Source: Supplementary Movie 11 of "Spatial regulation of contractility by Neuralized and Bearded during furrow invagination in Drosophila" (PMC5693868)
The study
The authors film living Drosophila embryos and change the activity of Neuralized, its Bearded (Brd) inhibitors or myosin regulators in the mesoderm or ectoderm, to ask how contractility in each tissue affects ventral furrow formation.

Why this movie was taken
It tests an active form of the myosin phosphatase Mbs, expressed in the ectoderm from two copies of a Tom>Mbs transgene. The genotype is uncertain: the printed label reads "2xTom>Mbs Brd", which suggests an embryo also lacking the Brd family genes, whereas the supplementary description says 2xTom>Mbs only. Top panel: MyoII-GFP (myosin II) in white. Bottom panel: the same field with MyoII-GFP in green and the membrane marker Gap43-Cherry in red. Spinning-disk imaging at 22 °C; the printed clock is in minutes, from -15 to 84, about 1 min per frame, and t=0 is the onset of apical constriction. No scale bar is visible, and the orientation is not stated for this movie.

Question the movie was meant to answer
Where and when does myosin II accumulate in this embryo, and how do the cells and the tissue surface change over time?

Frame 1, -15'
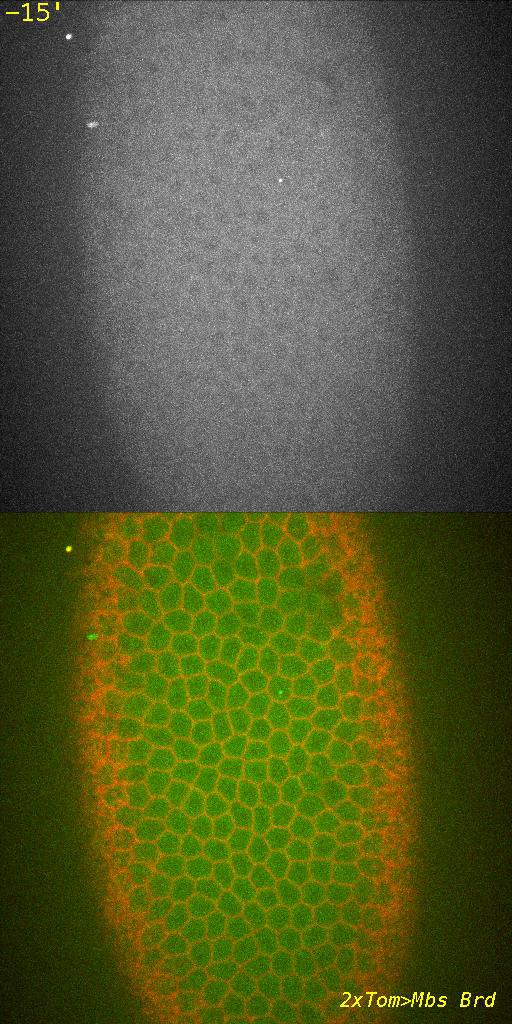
This is a Drosophila embryo shortly before gastrulation, an epithelial sheet enclosing the yolk and probably viewed ventrally, with its long axis running along the strip. Normally, Twist and Snail specify the ventral mesoderm, where Fog/T48 signalling through RhoGEF2, Rho1 and Rok activates apical myosin II. Actomyosin pulses then shrink the apices and fold the tissue inward, while the neighbouring ectoderm must yield and follow. Snail also represses Brd family genes such as Tom, freeing Neuralized to support mesodermal contractility; in the ectoderm, Brd proteins hold it in check. Active Mbs driven by Tom should dephosphorylate myosin light chain and weaken ectodermal contractility. The printed label is almost certainly right: Supplementary Movie 10, described as a Brd mutant with two Tom>Mbs copies, shows this same embryo, cell for cell. Mbs is therefore opposing ectopic Neuralized activity in an ectoderm that lacks its Brd inhibitors.

At -15 min the apical contractile machinery is not yet assembled. MyoII-GFP is a diffuse haze without medial clusters or junctional cables, so most of the visible pool is probably cytoplasmic; myosin at the cellularization front would lie deeper than this plane. Gap43-Cherry outlines closely packed polygons of broadly similar apical size, with no constricted midline band or furrow. Mesoderm and ectoderm are therefore still indistinguishable by shape, consistent with late cellularization.

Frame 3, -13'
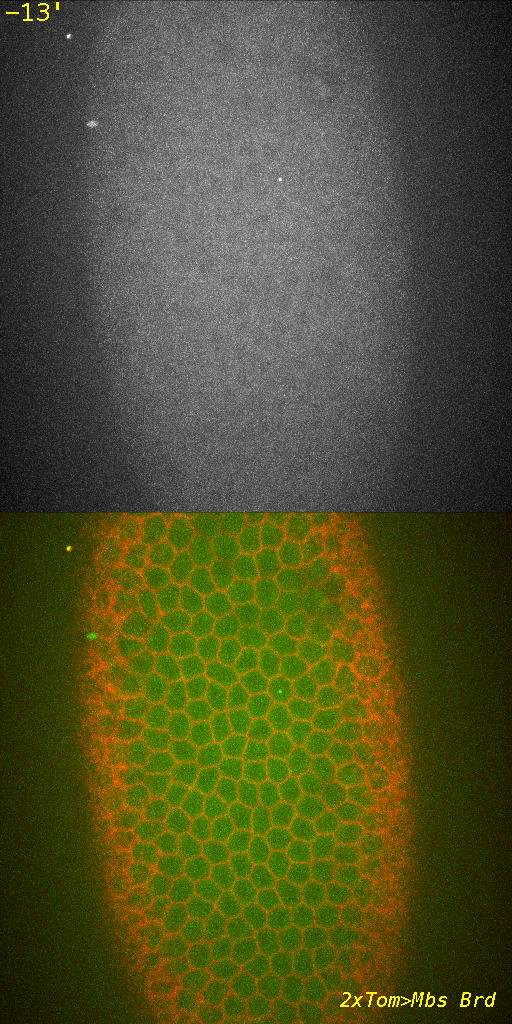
The epithelium stays mechanically quiet over these two minutes. MyoII-GFP remains a diffuse haze, without medial clusters, junctional cables or a brighter midline band. Gap43-Cherry shows the same cells keeping the same neighbours and roughly the same apical areas, so neither constriction nor cell rearrangement has begun. Some membranes look slightly thinner and straighter, but this is too small to separate from a minor focus shift.

Faint darker patches within cells in the MyoII-GFP channel, varying in clarity from minute to minute, probably mark nuclei that exclude myosin, which would fit the earlier reading of a mostly cytoplasmic pool. Fog/T48–Rho1 signalling has therefore probably not yet recruited myosin apically. The quiet state says nothing yet about Mbs: with no apical myosin network in any region, there is no visible contractility for the phosphatase to reduce, and no sign of premature Neuralized-driven activity despite the loss of the Brd genes.

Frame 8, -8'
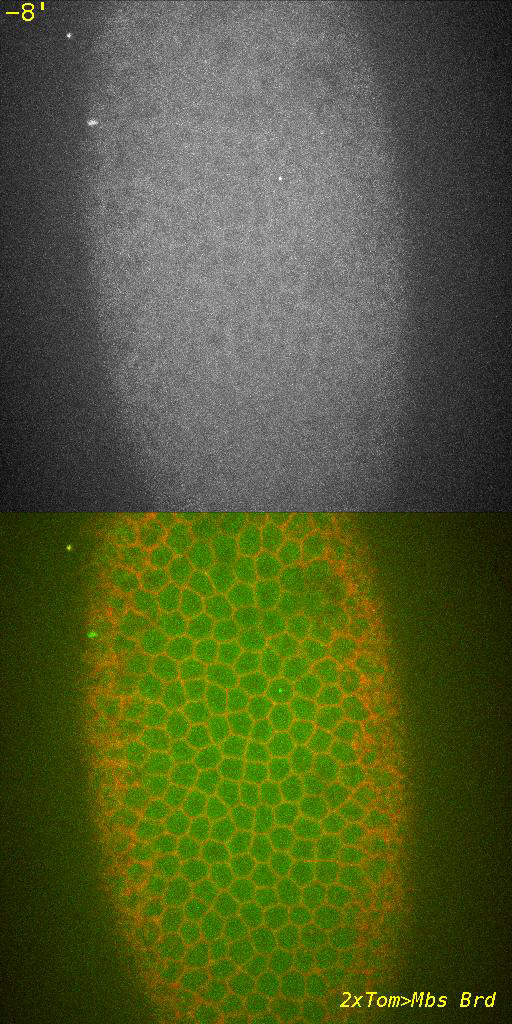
The epithelium is still holding its shape eight minutes before apical constriction. Gap43-Cherry shows the cells keeping their neighbours and roughly equal apical areas throughout, with no row narrowing along the midline and no stretching beside it. MyoII-GFP stays diffuse, with no apical clusters, junctional cables or band marking the future mesoderm. The dark patches, probably nuclei, come and go between minutes with no trend, as expected from small focus shifts rather than myosin pulses.

The membranes are therefore probably still being completed beneath this surface by cellularization, a step this plane cannot show, while Fog/T48 signalling has not yet built a detectable apical myosin network. The small differences in polygon shape do not add up to directed force. Without Brd proteins, unrestrained Neuralized has still produced no visible early myosin recruitment, but this cannot be credited to Mbs, because the contractile programme may simply not have started.

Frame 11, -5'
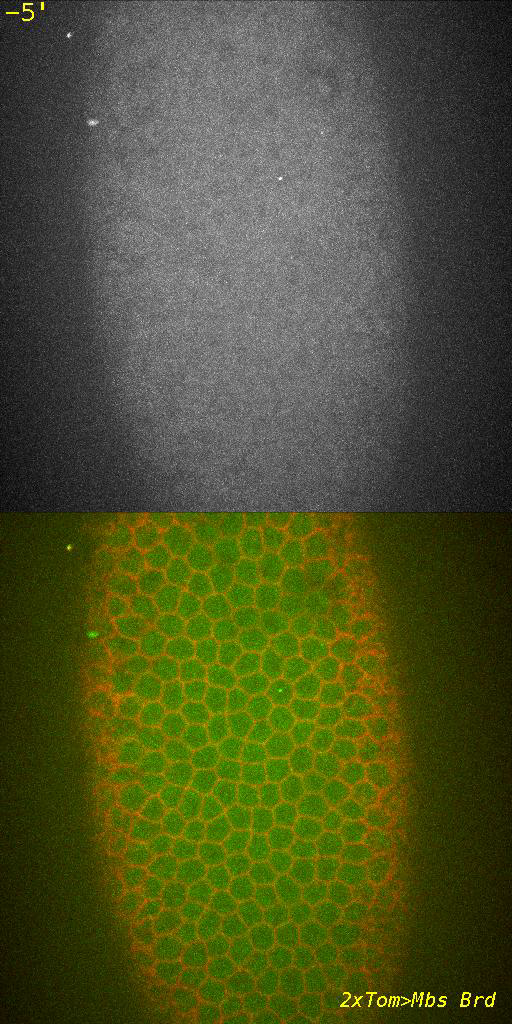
The epithelium remains in its pre-contractile state five minutes before apical constriction. Gap43-Cherry shows the cells keeping their neighbours and similar apical areas, with no midline row narrowing and no flanking row being stretched, so no tissue-scale pull is detectable. MyoII-GFP still lacks medial clusters, junctional cables or a band marking the mesoderm. The one persistent bright point keeps its size and place, unlike the pulsing clusters expected from actomyosin, so it is probably not the start of contraction.

The diffuse MyoII-GFP shows no lasting trend. The slight dimming in this frame also affects the field outside the embryo and not Gap43-Cherry, so it is a brightness flicker rather than myosin leaving the cytoplasm. Rho1–Rok signalling may already be building up in the mesoderm, but it has not yet produced visible apical myosin. Any Mbs effect, and any ectopic contractility from losing the Brd genes, therefore remains untested.

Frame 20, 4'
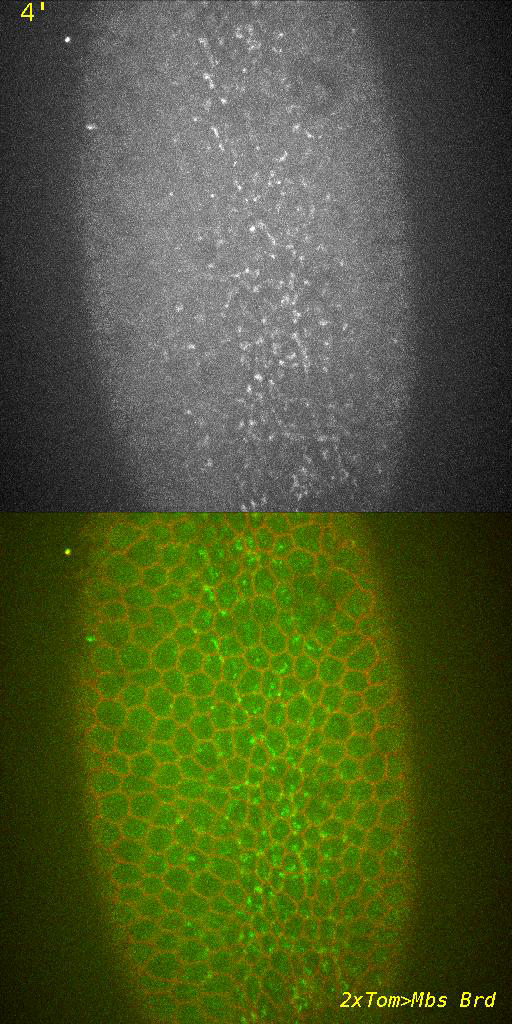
The mesoderm has switched on its apical contractile machinery. MyoII-GFP clusters are barely detectable at -1 min, appear in scattered cells by 1 min, and by 4 min fill a band several cells wide along the embryo's long axis. This band supports the ventral view and marks the presumptive mesoderm. Many clusters lie within the apices and others along cell borders, as expected if Fog/T48–Rho1–Rok signalling recruits myosin to the cortex and the clusters begin coupling to junctions. Recruitment is patchy from cell to cell, so activation is not synchronous.

Gap43-Cherry shows some apices in the band becoming smaller and less regular, especially where clusters are densest, but there is no furrow yet. Force is therefore just starting to deform cells.

Flanking cells keep rounded apices and almost no clusters. Active Mbs could be keeping ectodermal myosin low, but this early restriction also fits normal patterning, so it does not yet isolate an Mbs effect. It does show that Mbs has not blocked mesodermal myosin recruitment.

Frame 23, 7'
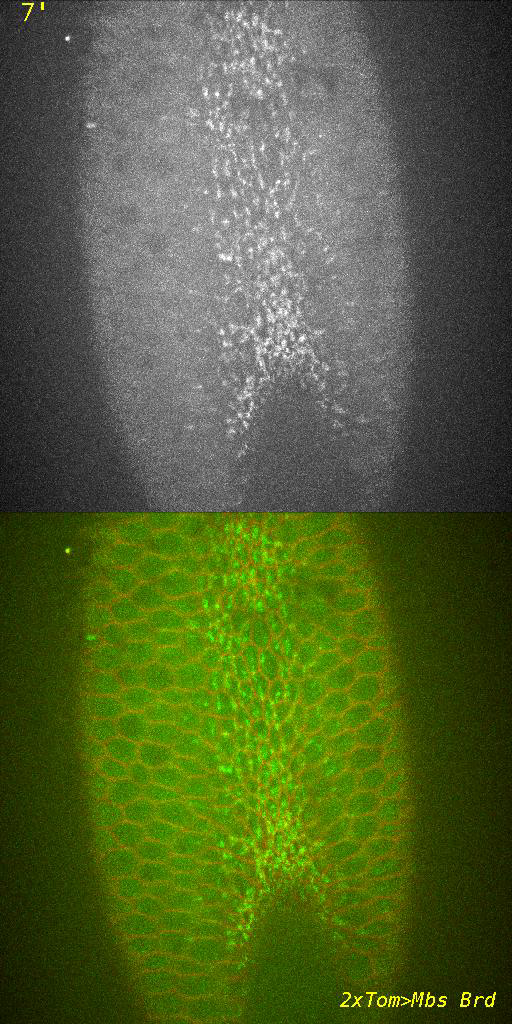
The mesoderm's contractile network is now generating tissue-scale force, and folding has begun at one end of the visible furrow region. Between 4 and 7 min, scattered MyoII-GFP clusters become a dense, narrower band. Its apices shrink, many remaining longer along the embryo axis than across it, as expected when a supracellular actomyosin network meets more resistance lengthwise.

At one end, the midline sinks from 6 min and becomes a smooth-sided depression by 7 min. MyoII-GFP and Gap43-Cherry disappear there together while flanking cells stay visible, so these cells have probably dropped below the focal plane rather than lost myosin. Elsewhere the band constricts but remains at the surface, so folding is not simultaneous along the axis.

Flanking cells stretch toward the midline with almost no myosin clusters, showing that they yield to the pull. The nearest may be lateral mesoderm; farther out, compliant ectoderm fits Mbs lowering its contractility, but normal ectoderm could also stretch.

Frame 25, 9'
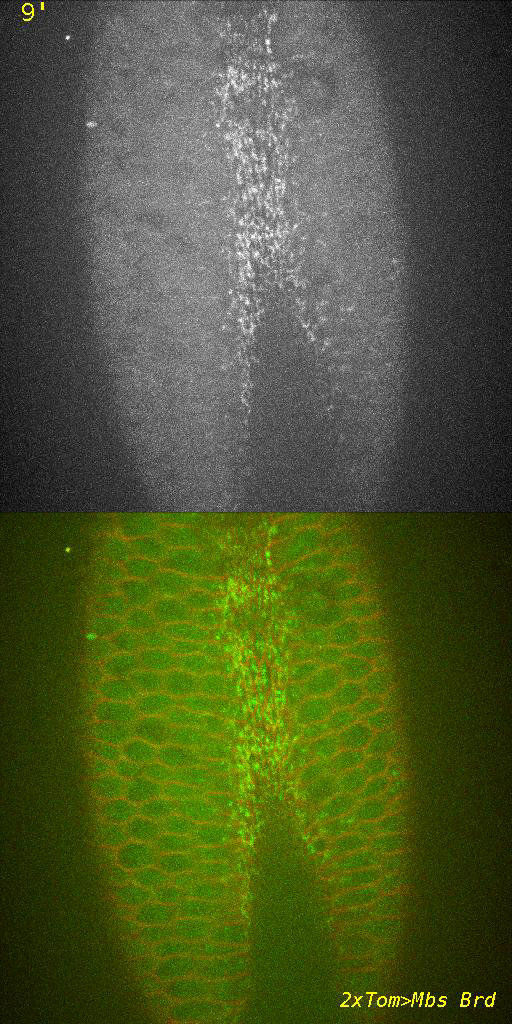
The mesoderm's contraction is now turning into invagination that spreads along the embryo. Between 7 and 9 min the depression advances steadily into tissue that was still constricting at the surface. Ahead of it, the MyoII-GFP band narrows by roughly a third, and its clusters crowd into strings running along the embryo axis, as expected when apices shrink mostly across the midline and their actomyosin couples through junctions. Myosin-bearing cells line the furrow's rim, and in its older part the two lips draw closer. At the opposite end, the band dims and thins, perhaps because it too is starting to sink.

Gap43-Cherry shows flanking cells stretching further toward the midline, most clearly beside the furrow, while keeping their borders intact and almost no apical myosin clusters. They are probably being pulled passively. In this Brd-mutant background, low ectodermal myosin would fit Mbs countering Neuralized-driven contractility. However, the wild-type ectoderm in the study's Movie 8 is equally quiet at this stage, so low myosin now is not by itself a Mbs signature.

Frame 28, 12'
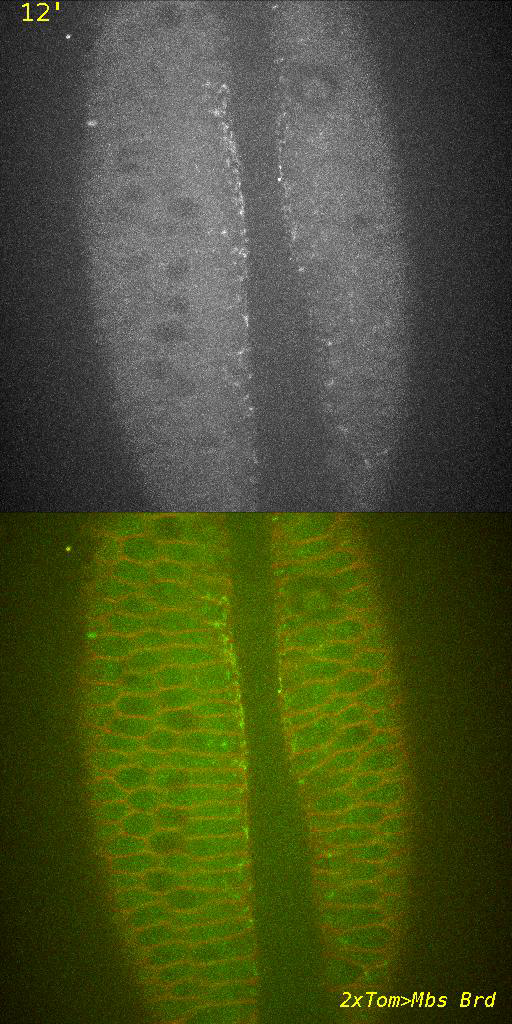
The mesoderm has now sunk out of the surface plane along the whole visible length of the embryo. The older depression advanced while a second one opened at the opposite end by 10 min, confirming that the dimming there was the start of folding. The two left a shrinking bridge of myosin-rich, constricted cells that had gone under by 11 min. Probably the coupled actomyosin network drew this last stretch inward from both sides.

MyoII-GFP remains only as strings along the lips, sparser by 12 min, as expected if marginal mesoderm cells carry their apical myosin over the rim; disassembly cannot be excluded. Only the oldest end of the furrow narrows slightly; the newer stretches are still widening, so the lips as a whole are not yet closing.

Gap43-Cherry shows flanking cells, especially on one side, drawn out toward the furrow with intact borders and few apical clusters. Such yielding fits Mbs keeping the ectoderm compliant even without Brd proteins, but a normal ectoderm would yield too.

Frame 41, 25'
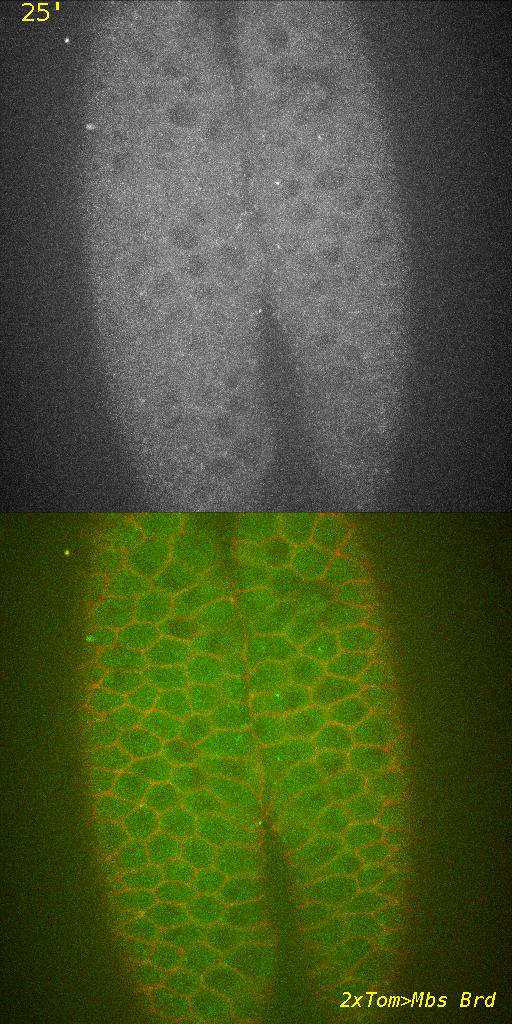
The furrow is now closing, and the germband has begun to extend. From 12 to 18–19 min the lips do not yet approach: the opening widens by roughly a quarter over much of its length while MyoII-GFP strings fade, as marginal cells roll inward or disassemble their myosin. The lips then meet quickly, touching partway along by 21 min. Contact spreads both ways into a midline seam, leaving a wedge open at one end at 25 min. The seam cells are probably mesectoderm, which normally meets at the ventral midline. With no continuous myosin cable left at the lips, closure is probably driven by the internalized mesoderm below this plane and the surrounding sheet moving inward.

From about 21 min, cells also flow along the embryo axis toward the end that folded first, probably posterior. By 25 min those nearest it move about 0.4 cell lengths per minute and those at the far end hardly at all, so the sheet lengthens by about 3% per minute. This matches the start of germband extension.

Gap43-Cherry shows flanking cells, stretched toward the furrow until about 19–21 min, becoming rounder by 25 min, as expected when the pull drops. Ectodermal myosin remains sparse, which fits active Mbs offsetting Brd loss.

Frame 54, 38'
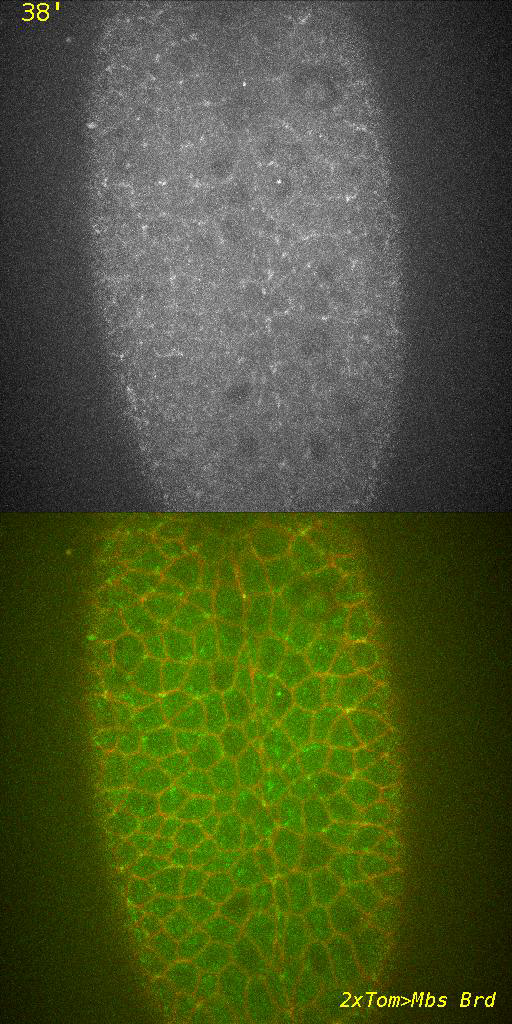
The ventral surface finishes sealing while the germband extends rapidly, and the ectoderm builds a myosin network of its own. The last wedge shortens from 27 to 31 min and is gone from view by 34 min. MyoII-GFP spots gather at its closing tip around 29 min, but they are too few to show that contraction drives closure.

The whole sheet streams along the axis toward the end that folded first, fastest at 33–36 min, at about half a cell length per minute. Cells nearer that end move faster, so between 25 and 38 min the tissue lengthens by about a third while flanks converge on the midline. Apices lengthen by only a few per cent, so cells must be rearranging, as in normal extension, where intercalation contributes about two-thirds (PMC11081494).

MyoII-GFP rises from about 29 min, first as scattered clusters and by 36–38 min as many junctional strings across the axis, the polarity that normally drives intercalation. Mbs thus does not abolish this network. Still, bright myosin covers about four times less area than in the Brd mutant of the study's Movie 8 at 38 min, and somewhat less than in wild type, as expected if Mbs suppresses the Brd excess. Contractility rises only after the mesoderm is inside, too late to oppose furrowing.

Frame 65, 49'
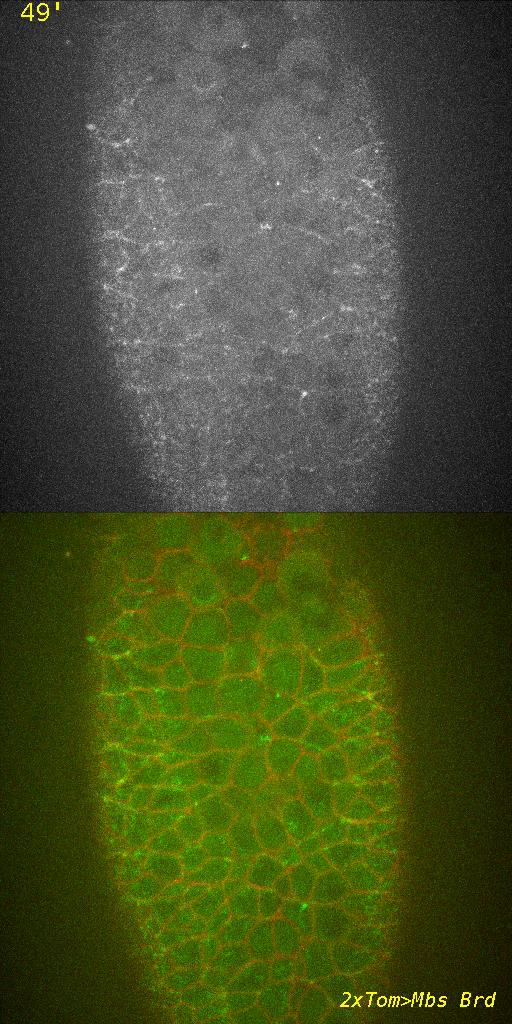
The germband completes its extension by intercalation and comes to rest. Axial flow slows from about 40 min and stops by 48 min, after cells have travelled roughly eight cell lengths since 21 min. Gap43-Cherry shows cells exchanging neighbours: among tracked cells, 6 of 39 contacts are lost between 35 and 45 min, nearly all between cells lying along the axis, while most new contacts join cells side by side. Before gastrulation only 3 of 157 were lost in ten minutes. MyoII-GFP strings across the axis become more distinct from about 40 min and by 47–49 min are strongest laterally, where many cells lengthen toward the midline. This planar bias probably drives the exchanges, so Mbs at this level still permits working junctional myosin.

Midline cells behave differently. From about 43–45 min, narrow seam cells give way to broad, rounder ones with few myosin clusters, and many lose the dark patch read as a nucleus. Large rounded cells also appear near the end opposite the flow's direction, the probable anterior, by 49 min. They are probably rounding up for mitosis, with nuclear envelope breakdown letting MyoII-GFP fill the interior; the mesectoderm normally divides as a group around this stage. A lower focal plane could contribute.

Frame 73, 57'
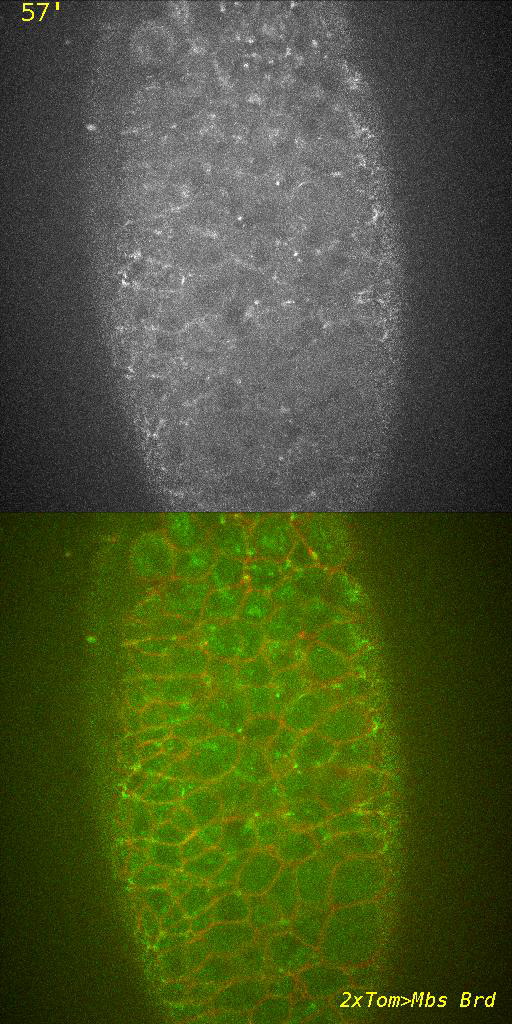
The ectoderm now seems to be cycling region by region between mitotic rounding and renewed apical contractility. Germband flow has stopped, and the sheet drifts back by up to about half a cell length. At the end where large rounded cells stood at 49 min, MyoII-GFP is diffuse at first; small clusters appear from about 52–53 min, and by 56–57 min many smaller cells carry medial apical clusters. A membrane cleft pushes into one rounded cell there at 52–54 min, although I cannot follow it to two daughters. The smaller cells are probably daughters rebuilding their actomyosin after division, and some bright spots between them could be remnants of contractile rings.

Toward the opposite end, on one side, cells enlarge from about 52 min into broad polygons with almost no apical myosin, probably another mitotic domain. In other Drosophila epithelia, mitotic entry disrupts apical myosin, which would explain this low patch without Mbs.

Flanking cells remain elongated toward the midline, but the strings across the axis become less continuous and more clustered. With extension over, polarized tension may be easing. Mbs evidently still permits medial as well as junctional myosin.

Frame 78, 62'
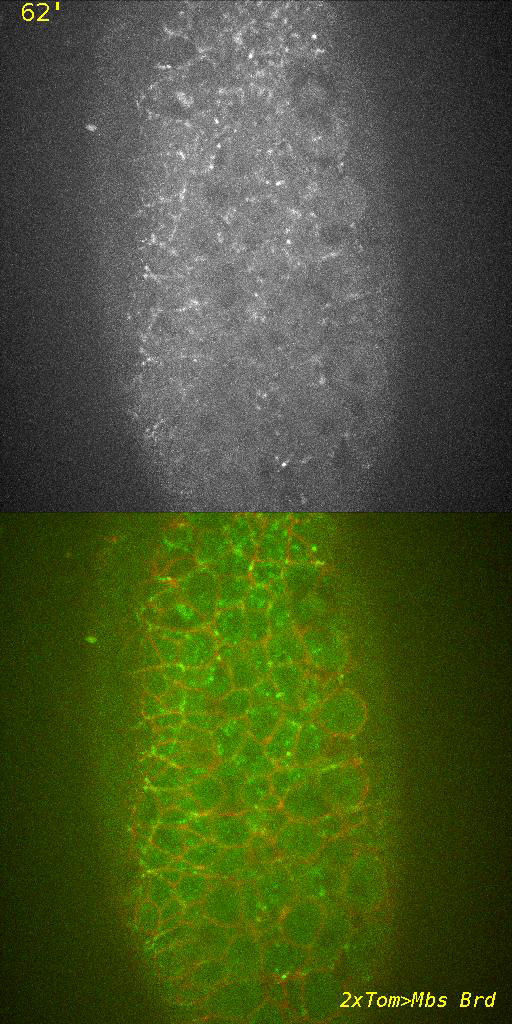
Mitotic rounding now seems to be passing along one flank of the ectoderm while the opposite flank keeps its tension-bearing myosin. Between 57 and 62 min, several cells on that flank become nearly circular in Gap43-Cherry and stand apart from their angular neighbours. Their MyoII-GFP is diffuse, and the clusters that lined this side at 57 min are largely gone by 60–61 min. Mitotic entry dismantling the apical network would explain this, though the visible sheet also shifts and narrows, so some of the myosin may have left the focal plane.

In the later domain, one very broad cell appears to divide: it blurs at 59 min, its border notches at 60 min, and by 61–62 min a new membrane separates two side-by-side cells. Neighbouring broad cells also give way to smaller round ones, several with dark, nucleus-like patches by 60 min. This strongly supports the mitotic reading of the myosin-poor patch.

On the other flank, cells stay stretched toward the midline with myosin strings along their borders. Smaller midline cells keep medial clusters, and short bars appear between some of them, possibly contractile-ring remnants. This local loss need not reflect Mbs, whose expression pattern here is not shown.

